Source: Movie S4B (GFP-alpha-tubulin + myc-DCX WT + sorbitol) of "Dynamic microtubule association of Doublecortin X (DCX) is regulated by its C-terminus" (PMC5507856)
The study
The authors use fluorescence recovery after photobleaching (FRAP) in living cultured cells to study how DCX and tubulin exchange on microtubules, comparing full-length DCX with a version lacking its C-terminus, and testing drugs and hyperosmotic stress.

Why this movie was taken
It is one of a set following tubulin under hyperosmotic stress, alone or with a DCX construct. COS-1 cells express GFP-alpha-tubulin (green, labels tubulin) and full-length myc-tagged DCX (not fluorescent, so not seen), and were treated with 0.5 M sorbitol for 1 h. Single panel, confocal, 63x objective, 37 °C. The methods give ten pre-bleach images, a 1 s full-power laser bleach of a small region containing microtubules, then images every 3 s for 60 s. The file has 60 frames, which does not clearly match this, so the frame times are unsure. No clock or scale bar is printed.

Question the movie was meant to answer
After a small region is bleached, does GFP-tubulin fluorescence return there, and how fast and how completely, in stressed cells with full-length DCX?

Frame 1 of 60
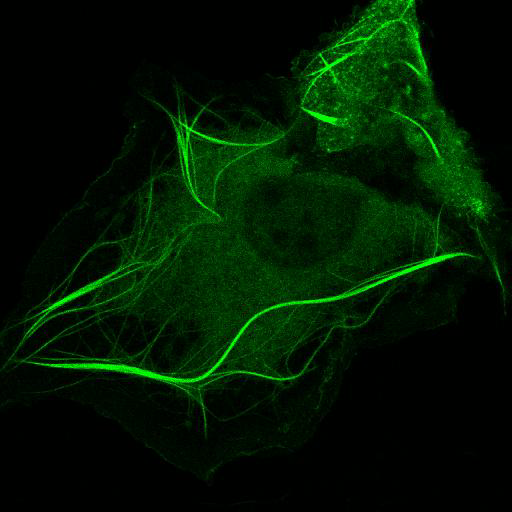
This COS-1 cell holds its tubulin in two pools: microtubule polymer and free αβ-dimers. Dimers normally join and leave mainly at microtubule ends, as plus ends grow and shrink, while the lattice between exchanges little. DCX, unseen here, is known from other work to bind between protofilaments, stabilise the lattice and promote bundling.

The cell's GFP-tubulin is concentrated in a few thick, curved bundles, one sweeping beneath the nucleus from one end of the cell to the other and fraying into finer strands. Few microtubules radiate from a centre beside the nucleus as in a typical interphase array, which fits DCX bundling, although the myc-DCX itself cannot be confirmed in this cell. A diffuse cytoplasmic haze, weaker in the nucleus, probably includes the free dimers that could resupply a bleached site. The neighbouring cell, with short bundles and a brighter, grainy cytoplasm, looks more contracted, perhaps from expression level or water loss.

After an hour in sorbitol, water loss should have crowded the cytoplasm, which in other cells slows microtubule dynamics. No bundle shows a bleached gap yet, so this looks like the pre-bleach state. Bleaching will test whether dimers can replace darkened subunits within about a minute; a persistent gap would mean stable, slowly exchanging polymer.

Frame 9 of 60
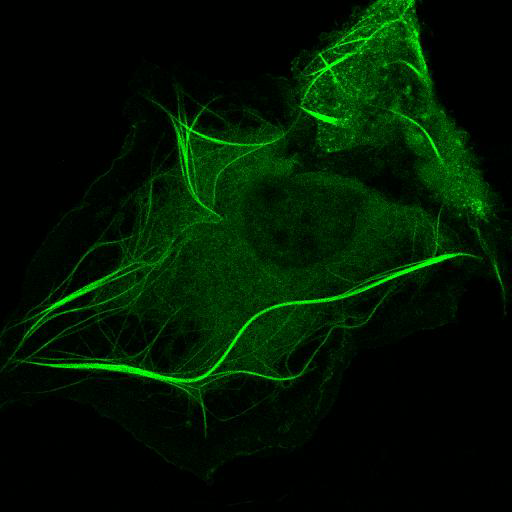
The microtubule array holds steady over these frames, with no bleached gap yet, which fits the pre-bleach series. The long bundle beneath the nucleus keeps its bends and its frayed side strands, and the fan of bundles beside the nucleus keeps its sharp, hooked tip. Sliding or buckling by motors would have shifted these shapes, so little net force is moving the bundles on this timescale. Crosslinking by DCX and a crowded, water-depleted cytoplasm could both contribute, but this movie alone cannot separate them.

The finer microtubules show no clear growth or shortening either, though the uncertain frame interval prevents a rate estimate. Stillness does not prove that subunits are locked in place: while GFP-tubulin replaces GFP-tubulin, exchange at steady state is invisible. Only a bleach can reveal it. The diffuse cytoplasmic tubulin also shows no sustained loss, so imaging has probably not depleted the labelled pool noticeably.

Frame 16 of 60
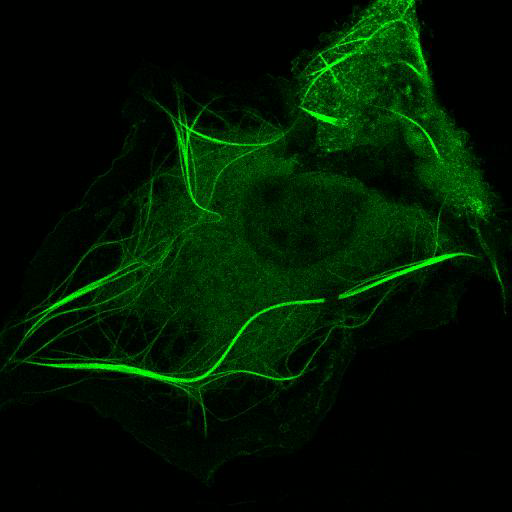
The bundle beneath the nucleus has now been bleached, and free dimers refill the site while the polymer does not. A short gap appears between frames 10 and 11, matching the ten pre-bleach images. The diffuse tubulin bleached around it regains about half its loss by frame 16, roughly 15 s if the 3 s interval applies. That is slow for free dimers over so short a distance, so either the crowded cytoplasm hinders them or the frames are closer together. The bundle itself rises only from about 6% to 14% of its former brightness, no more than this haze explains, so incorporation into the lattice is what lags. The microtubules are probably still there but dark: both flanks keep their course, with no recoil or shrinkage as might follow a cut. The gap neither drifts nor splits, so no sliding within the bundle is visible.

The array is not force-free, however. The hooked bundle beside the nucleus starts to bow away from the nucleus, its sharp bend rounding while its tip barely moves. Motor forces or elastic relaxation could do this. The bowing begins around the time of the bleach but far from the site, so a link is not shown.

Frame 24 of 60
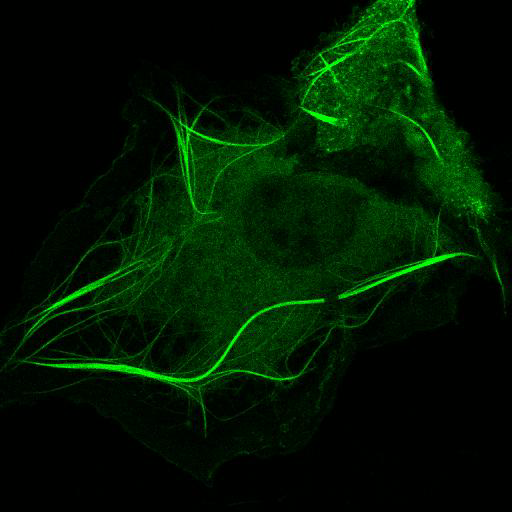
The bleached bundle still shows no clear tubulin recovery, about 40 s after bleaching if the 3 s interval holds. The gap keeps its width and sharp edges while unbleached tubulin remains in the surrounding cytoplasm, so incorporation rather than supply probably limits recovery. Few growing ends seem to pass through this stretch, since new polymer would cross the gap as bright strands. Slow lattice exchange is expected of microtubules generally, so this result alone cannot be credited to DCX or sorbitol, and faint recovery would need measuring.

The hooked bundle beside the nucleus keeps deforming. Its elbow moves outward and tightens into a near right angle, and its hairpin end opens into two separate arms. Tighter bending costs elastic energy, so simple relaxation, which I offered earlier, no longer suffices; motors or contracting cytoplasm probably load it. The bundle can therefore bend while the bleached one, elsewhere in the cell, shows no sign of renewing its subunits.

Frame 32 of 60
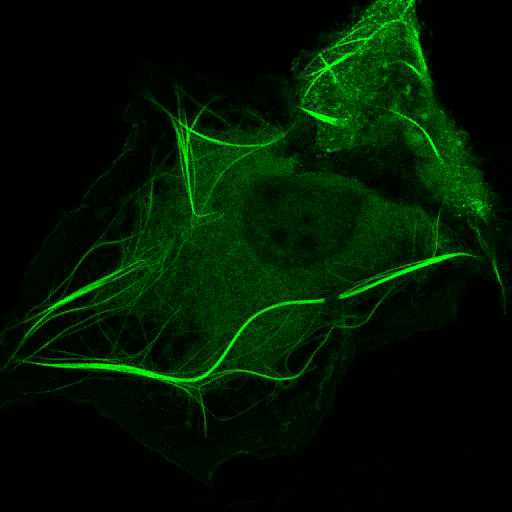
The bleached microtubules still have not visibly regained GFP-tubulin, although about a minute has passed since the bleach if the 3 s interval holds, which covers the planned recovery period. The gap keeps its width and place, no bright strand crosses it, and its brightness has levelled off near 15% of the pre-bleach value, close to the dimer haze around it. Most subunits in this stretch therefore appear to stay put, with neither lattice exchange nor newly grown polymer filling it.

The hooked bundle beside the nucleus deforms more slowly now. Its elbow creeps slightly further and keeps roughly a right angle, while its long arm straightens and its upper end stays in place. The bend is thus held rather than springing open, probably by continued load or crosslinks. The tip of its short arm fades, through shortening, sliding round the bend or leaving the focal plane.

The strands that linked the hook to the neighbouring bundle fan dim and splay into separate, wavier paths. The nucleoli keep their contrast, so a general focus shift is unlikely. The strands may be unbundling or buckling as the elbow moves toward the fan, though some could also be shortening.

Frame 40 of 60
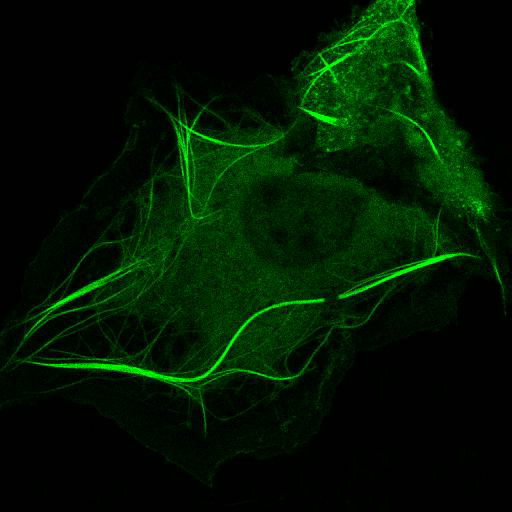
The bleached bundle still shows no visible tubulin recovery, now about 90 s after bleaching if the 3 s interval holds, longer than the planned 60 s, so the true timing remains unsure. The gap keeps its edges and both flanks stay aligned, so the marked polymer has neither visibly exchanged its subunits nor slid along the bundle. The longer wait strengthens the case for a stable lattice, but does not separate DCX from sorbitol as the cause.

The hooked bundle beside the nucleus keeps its bend and tightens it only slightly, while the elbow moves a little further from the nucleus and the upper end stays anchored. Its load therefore seems to persist. Inside the bend a fine strand becomes visible from about frame 34, branching from the long arm and reaching toward the neighbouring curved strand, so that the two form a V. It could be a microtubule peeling away from the bent bundle, whose stiffness resists the curve, or new growth; these frames do not decide. The splayed strands at the fan's inner end stay faint and wavy, so their change lasts.

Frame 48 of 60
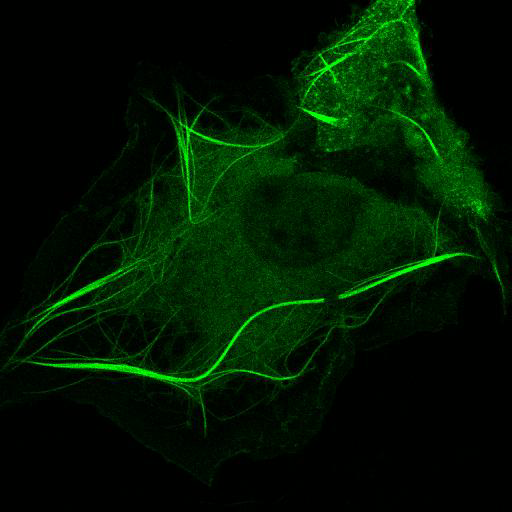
The bleached bundle still shows no visible return of GFP-tubulin, now nearly two minutes after bleaching if the 3 s interval holds. Its gap keeps its place and width, and no clearly fluorescent strand crosses it. Its brightness stays at the level of the refilled dimer haze, so neither lattice exchange nor new growth has added detectable polymer to this stretch.

The hooked bundle beside the nucleus bends more tightly: its elbow narrows and moves deeper into the cytoplasm, away from its anchored upper end. The change continues in the same direction as before, which suggests a sustained load, probably from motors or contracting cytoplasm, rather than thermal wobble.

In the bundle fan that the elbow is approaching, a fine strand now bends into a narrow hairpin. Stiff microtubules fold like this when pushed along their length, so the material between hook and fan is probably being compressed, although two overlapping strands could look similar. Mechanical remodelling thus continues, while the bleached polymer elsewhere retains most of its subunits.

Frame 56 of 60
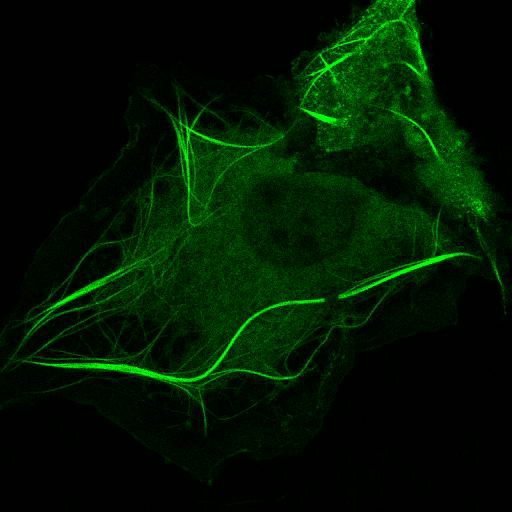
The bleached bundle still shows no visible tubulin recovery, now a little over two minutes after bleaching if the 3 s interval holds. Its gap keeps its width and position, while both flanks and the surrounding dimer haze stay fluorescent. Labelled dimers are therefore still available, but too few enter this stretch to be seen, and no growing microtubule visibly fills it. This fits a long-lived lattice, although this cell alone cannot name DCX or sorbitol as the cause.

The hooked bundle beside the nucleus keeps creeping deeper into the cytoplasm. The tip of its bend broadens slightly into a small J, but the bundle's overall turn still increases, so the load has not visibly been released; curvature is probably spreading over a slightly longer stretch. The upper end stays in place. The fine strand in the neighbouring fan keeps its hairpin, so that fold is not a passing fluctuation. Bundles can thus bend without visible subunit renewal in the bleached one.

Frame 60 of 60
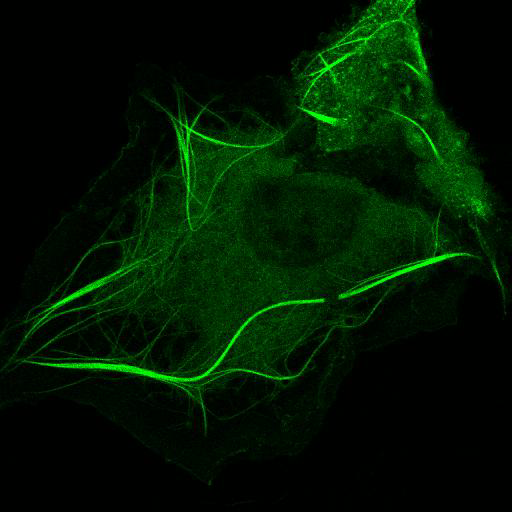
The bleached bundle ends the movie without visible tubulin recovery, nearly two and a half minutes after the bleach if the 3 s interval holds. Its dark stretch keeps sharp edges between steady flanks and ends at about 16% of its pre-bleach brightness, a level the returned dimer haze accounts for. Most of its subunits have probably stayed in a long-lived lattice, with little new polymer growing through. The contributions of DCX and sorbitol need matching cells.

The hooked bundle beside the nucleus moves faster at the end. Its bend sharpens into a pointed loop and advances about as far in these last four frames as in the ten before, while its upper part stays in place. A crosslink giving way or a rising load could cause such a step, though tilt through focus could add to it. The fine side strand inside the bend still ends against the neighbouring curved strand, which continues faintly toward the loop. Slow subunit exchange in one bundle therefore coexists with mechanical remodelling in another.

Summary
This stressed COS-1 cell keeps tubulin as polymer and as free dimers, which normally join and leave mainly at microtubule ends. Its polymer is gathered into thick, curved bundles rather than a radial array, which fits bundling by DCX, although the myc-DCX is unseen. The array held nearly steady through frame 9. The bundle beneath the nucleus was bleached between frames 10 and 11. The dimer haze around the site regained half its loss by about frame 16 and most of it by the end, but the gap in the bundle kept its place, width and sharp edges to frame 60, nearly two and a half minutes after the bleach if the 3 s interval holds. The lattice there has probably exchanged few subunits.

Elsewhere, the hooked bundle beside the nucleus bent progressively from about frame 10. Its elbow rounded and moved outward by frame 16, formed a near right angle by frame 24, then narrowed and moved deeper, ending as a pointed loop while its upper part stayed put. Fine strands toward the neighbouring fan splayed, and one appeared folded into a hairpin by frame 48. Slow subunit exchange thus coexisted with mechanical remodelling, probably driven by a sustained load.

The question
GFP-tubulin did not detectably return to the bleached polymer. Frame 1 shows the bundle intact, and frames 16, 32, 48 and 60 show the same gap between steady flanks. The site rose from about 6% to 16% of its pre-bleach brightness, mostly within ten frames, and this small, quick part matches free dimers diffusing back rather than polymer renewal. Imaging loss was only about 5%. Times remain uncertain because the frame interval is. Laser damage within the gap cannot be fully excluded, although the flanks did not recoil or shrink. One cell cannot separate DCX from sorbitol. In companion movies, a sorbitol-treated cell without DCX and an unstressed cell with DCX also keep visible gaps, so neither alone is clearly needed for slow exchange; stable microtubules exchange slowly anyway.

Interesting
First, the hooked bundle bends further and further while the bleached bundle keeps its course. Motors or contracting cytoplasm could load it unevenly, with crosslinks anchoring its upper part, and the folding of strands in the nearby fan fits compression between the two. The shape change is clear, but the cause is a guess, and tilt through focus could exaggerate it. Z-stacks with dynein, kinesin or myosin inhibitors would test it.

Second, the bleached gap neither drifts nor splits, so microtubules in this bundle show no visible sliding or treadmilling. DCX crosslinks could lock them together: the companion sorbitol cell without DCX has scattered, wavy microtubules instead of thick bundles. I am fairly sure of the immobility, not of its cause. Bleaching several stripes in cells with and without DCX, each with and without sorbitol, would test this.

Third, the neighbouring cell has shorter bundles and a brighter, grainy cytoplasm, perhaps from a higher tubulin load, less DCX or a stronger response to water loss. The difference is clear, but its meaning is very uncertain. Myc staining of the same cells, with imaging before and after sorbitol, would help.

